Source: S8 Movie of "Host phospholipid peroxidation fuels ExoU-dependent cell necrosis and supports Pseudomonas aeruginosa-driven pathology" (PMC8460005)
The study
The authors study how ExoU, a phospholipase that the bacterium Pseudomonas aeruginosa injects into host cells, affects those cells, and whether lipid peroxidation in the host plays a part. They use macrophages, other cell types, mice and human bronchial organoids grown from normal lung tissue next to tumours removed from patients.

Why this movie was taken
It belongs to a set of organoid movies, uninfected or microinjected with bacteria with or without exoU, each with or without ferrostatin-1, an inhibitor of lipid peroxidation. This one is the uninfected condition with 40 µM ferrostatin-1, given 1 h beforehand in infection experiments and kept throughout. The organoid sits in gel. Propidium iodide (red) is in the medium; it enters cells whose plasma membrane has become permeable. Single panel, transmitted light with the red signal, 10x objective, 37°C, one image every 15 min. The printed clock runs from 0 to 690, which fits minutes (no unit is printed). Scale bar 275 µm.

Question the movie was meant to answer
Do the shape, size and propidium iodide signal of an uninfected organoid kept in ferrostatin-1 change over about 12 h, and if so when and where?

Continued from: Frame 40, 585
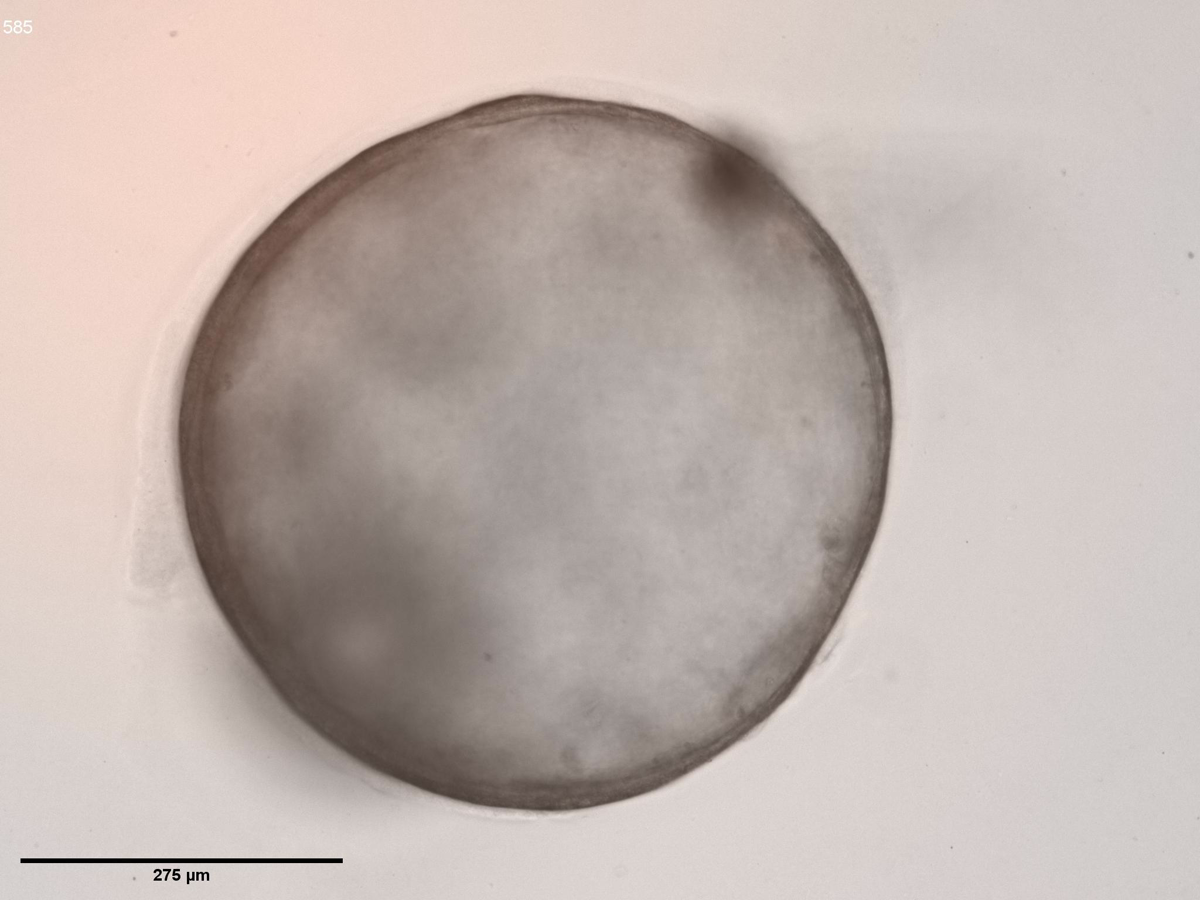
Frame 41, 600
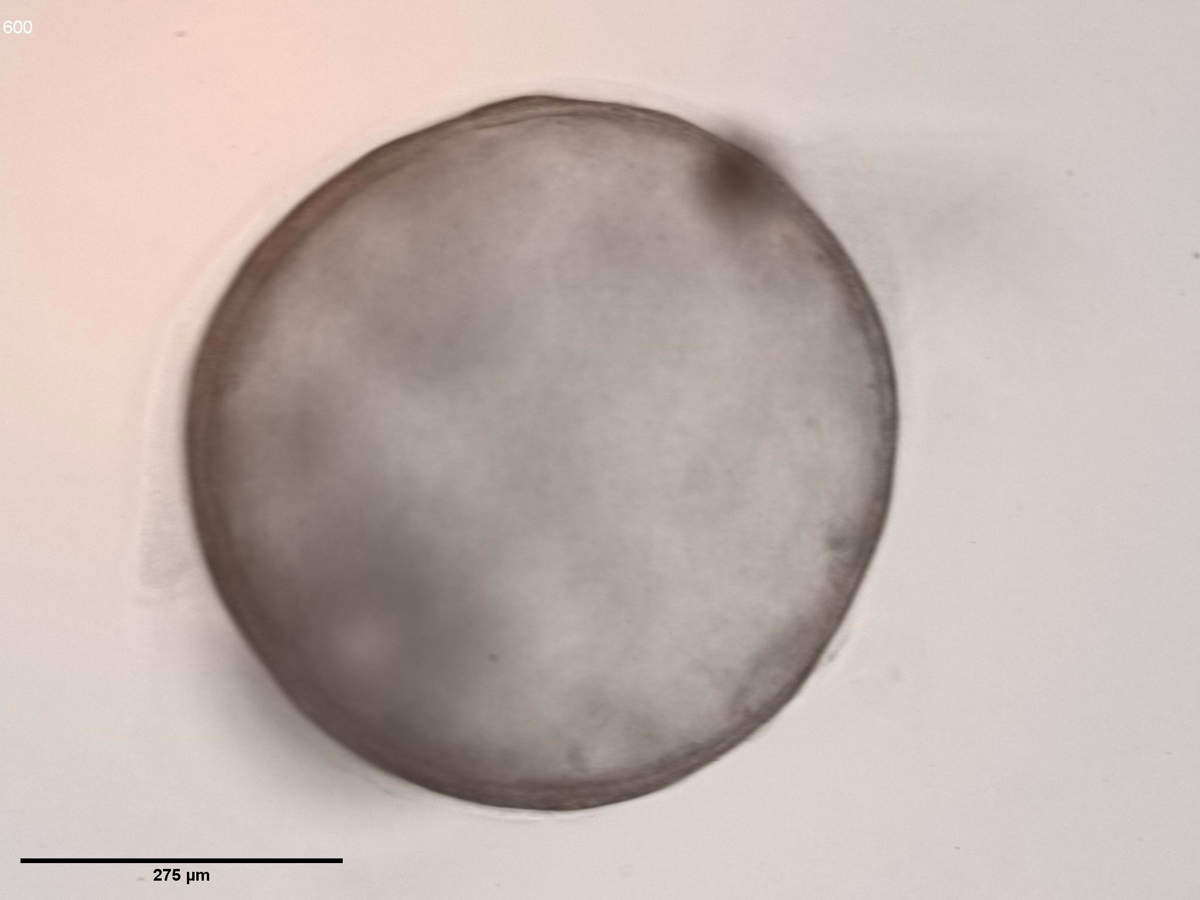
The epithelium keeps nearly the volume it had at 585. The whole sphere shifts sideways by about 5-6 µm, but specks in the gel move about as far in the same direction, so this is drift, not swelling, crawling or collapse. The diameter falls by about 0.1%, which is within error for a single 15-minute step but is what the earlier rate of loss predicts, so slow net absorption may be continuing.

The crest and flattened stretch beside the dark marginal patch persist, which fits a sheet that is still under slightly less tension. Both lateral walls look softer while the other walls stay sharp, so the organoid was probably moving during the exposure; its outline is unbroken.

The reddish band on the flank facing the tinted gel is no stronger than at 585. The same blur smooths its texture and makes it stand out a little, and it shows no bright nuclei. It does not establish membrane failure.

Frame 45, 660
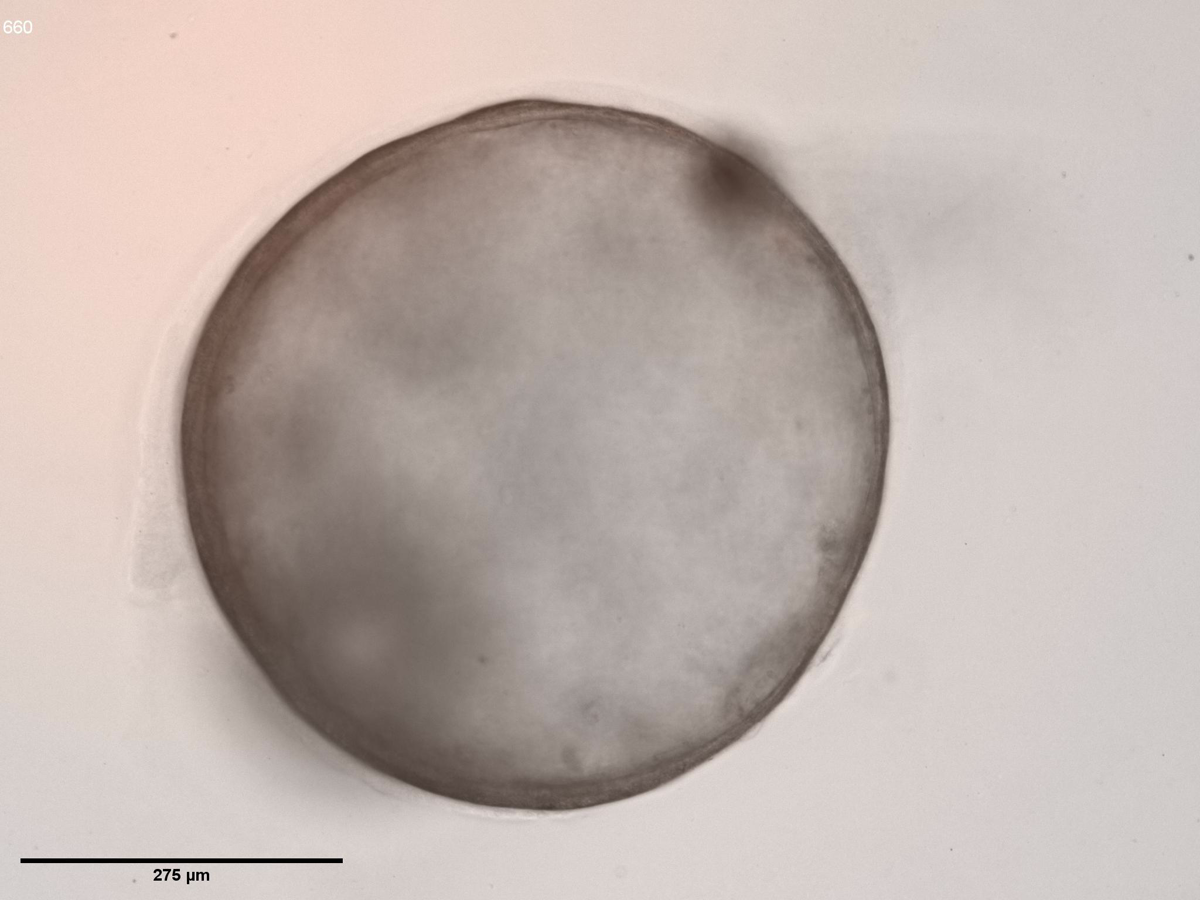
The epithelium is still slowly giving back fluid. Over this hour the sphere narrows by about 0.6%. Gel specks show the whole field drifting about 5 µm, but beyond that drift every flank closes in by roughly 1-2.5 µm. The change continues the earlier trend at a similar pace. If equal in all directions, it is nearly 2% less volume, and the organoid has now lost all of its early gain, passing its starting diameter at about 630-645. Net absorption remains the likeliest cause, though a slow leak between cells, active contraction of the sheet or slow concentration of the medium by evaporation is not excluded.

The wall stays unbroken and keeps its shallow crest and flattened stretch, so tension is probably easing gently without collapse. The lateral walls that were soft at 600 are sharp again, which supports movement over damage.

The reddish band on the flank facing the tinted gel neither strengthens nor resolves into nuclei, which weakens the case for propidium iodide uptake there. After 11 h in ferrostatin-1, weak signal in the one small clump beside the dark marginal patch is the only local sign that any membrane may have failed.

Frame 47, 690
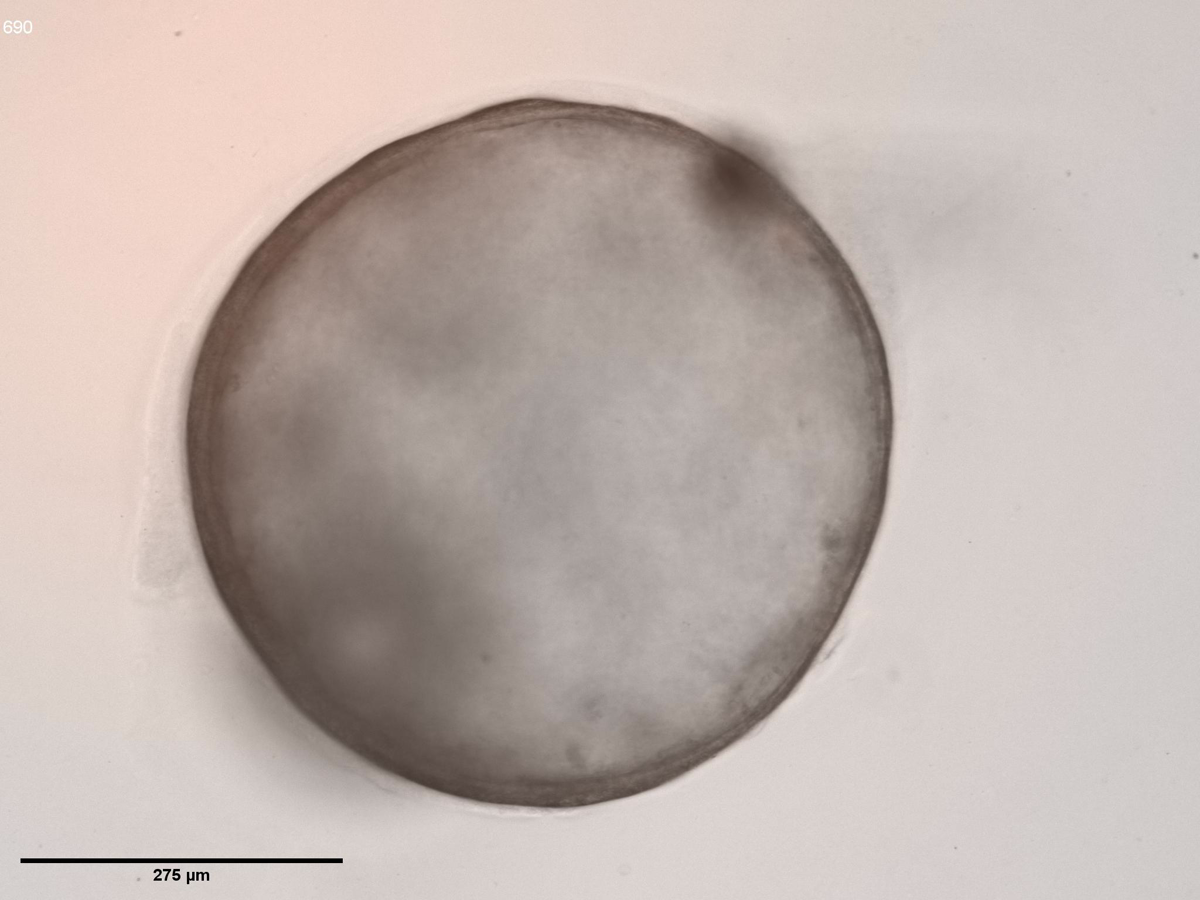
The epithelium ends the recording with an unbroken wall and slightly smaller than it began, still shrinking at the earlier pace. The diameter falls by nearly 0.3% in this last half hour, to about 0.4% below the starting value, or roughly 1% less volume than at the start. The whole organoid shifts about 4 µm, but gel specks shift similarly, so that part is drift. The crest and flattened stretch persist, as expected if tension has eased a little without collapse.

The reddish band on the flank facing the tinted gel is unchanged and still shows no distinct nuclei, so weak propidium iodide uptake there is not established. The small clump beside the dark marginal patch remains weakly marked.

Over 11.5 h in ferrostatin-1, then, this organoid swelled slightly until about 330, turned at about 345, and slowly gave all of that volume back, probably through a changing balance of secretion and absorption. Membrane failure, if any, stayed confined to about one clump. One organoid cannot show whether ferrostatin-1 influenced this; that needs the untreated uninfected control.

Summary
Human bronchial epithelial cells form a sealed sheet around a fluid-filled lumen. In airway epithelia generally, anion channels such as CFTR drive fluid secretion and the sodium channel ENaC drives absorption (PMC5103292), while junctions retain the fluid. The wall stayed unbroken for 11.5 h, but lumen volume probably changed slowly. The organoid widened by about 2.2% up to 330, roughly 6-7% more volume if growth was equal in all directions, and gel specks around it were pushed outward. It turned at about 345 and then shrank steadily, passing its starting size at about 630-645 and ending about 0.4% narrower, with no plateau at the end. A shift from net secretion to net absorption would explain this, but the movie measures size, not transport. Sideways movements were mostly stage or gel drift. One small clump beside the dark marginal patch took up weak propidium iodide signal between 60 and 105; the rest of the sheet showed no distinct uptake, so prolonged ferrostatin-1, dye and imaging were compatible with a largely intact epithelium.

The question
Shape and size changed little. The organoid stayed a closed, rounded sphere, swelling by about 2% in diameter until 330, most on one flank, and shrinking on all flanks from 345; frames 0, 180, 330, 495 and 690 show this. Propidium iodide appeared distinctly in only one spot about a cell or two wide, weak and not spreading after 105. The reddish band on the flank facing the tinted gel came on by 15 together with that tint and faded with it, so it is probably background. A faint overall reddening of the wall also occurs in unmarked wall of the untreated control, so it is not specific to this condition. The movie answers clearly that there was no collapse or widespread membrane failure. In the companion untreated movie, one uninfected organoid had a marked patch from the first frame that grew brighter and wider, and it narrowed by about 2% overall without first swelling. With one organoid in each, the difference cannot be credited to ferrostatin-1.

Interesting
1. The swelling and later shrinkage may reflect a changing balance of secretion and absorption. Confidence in the size change is high; confidence in its cause is low. The untreated organoid also shrank, so a shared cause such as evaporation concentrating the medium is possible. Test with three-dimensional volume imaging, osmolarity measurements, and blockers of CFTR or ENaC.

2. The wall beside the dark marginal patch has a shallow crest and a flattened stretch. Both are present at the start and sharpen a little as the organoid shrinks, so falling tension may accentuate them but did not create them. They could mark local differences in wall thickness, stiffness or cell type, or gel constraint (low confidence). Test with actin, basal-cell and ciliated-cell staining, plus local laser cuts to compare recoil.

3. Granular material stays along one inner wall while its texture changes. It may be mucus or shed cells held against the epithelium (moderate for attachment, low for identity). A sealed barrier could keep propidium iodide from dead luminal cells, hiding them, while the one marked clump may be dead cells the dye can reach. Test with mucin and DNA staining, and propidium iodide microinjected into the lumen.

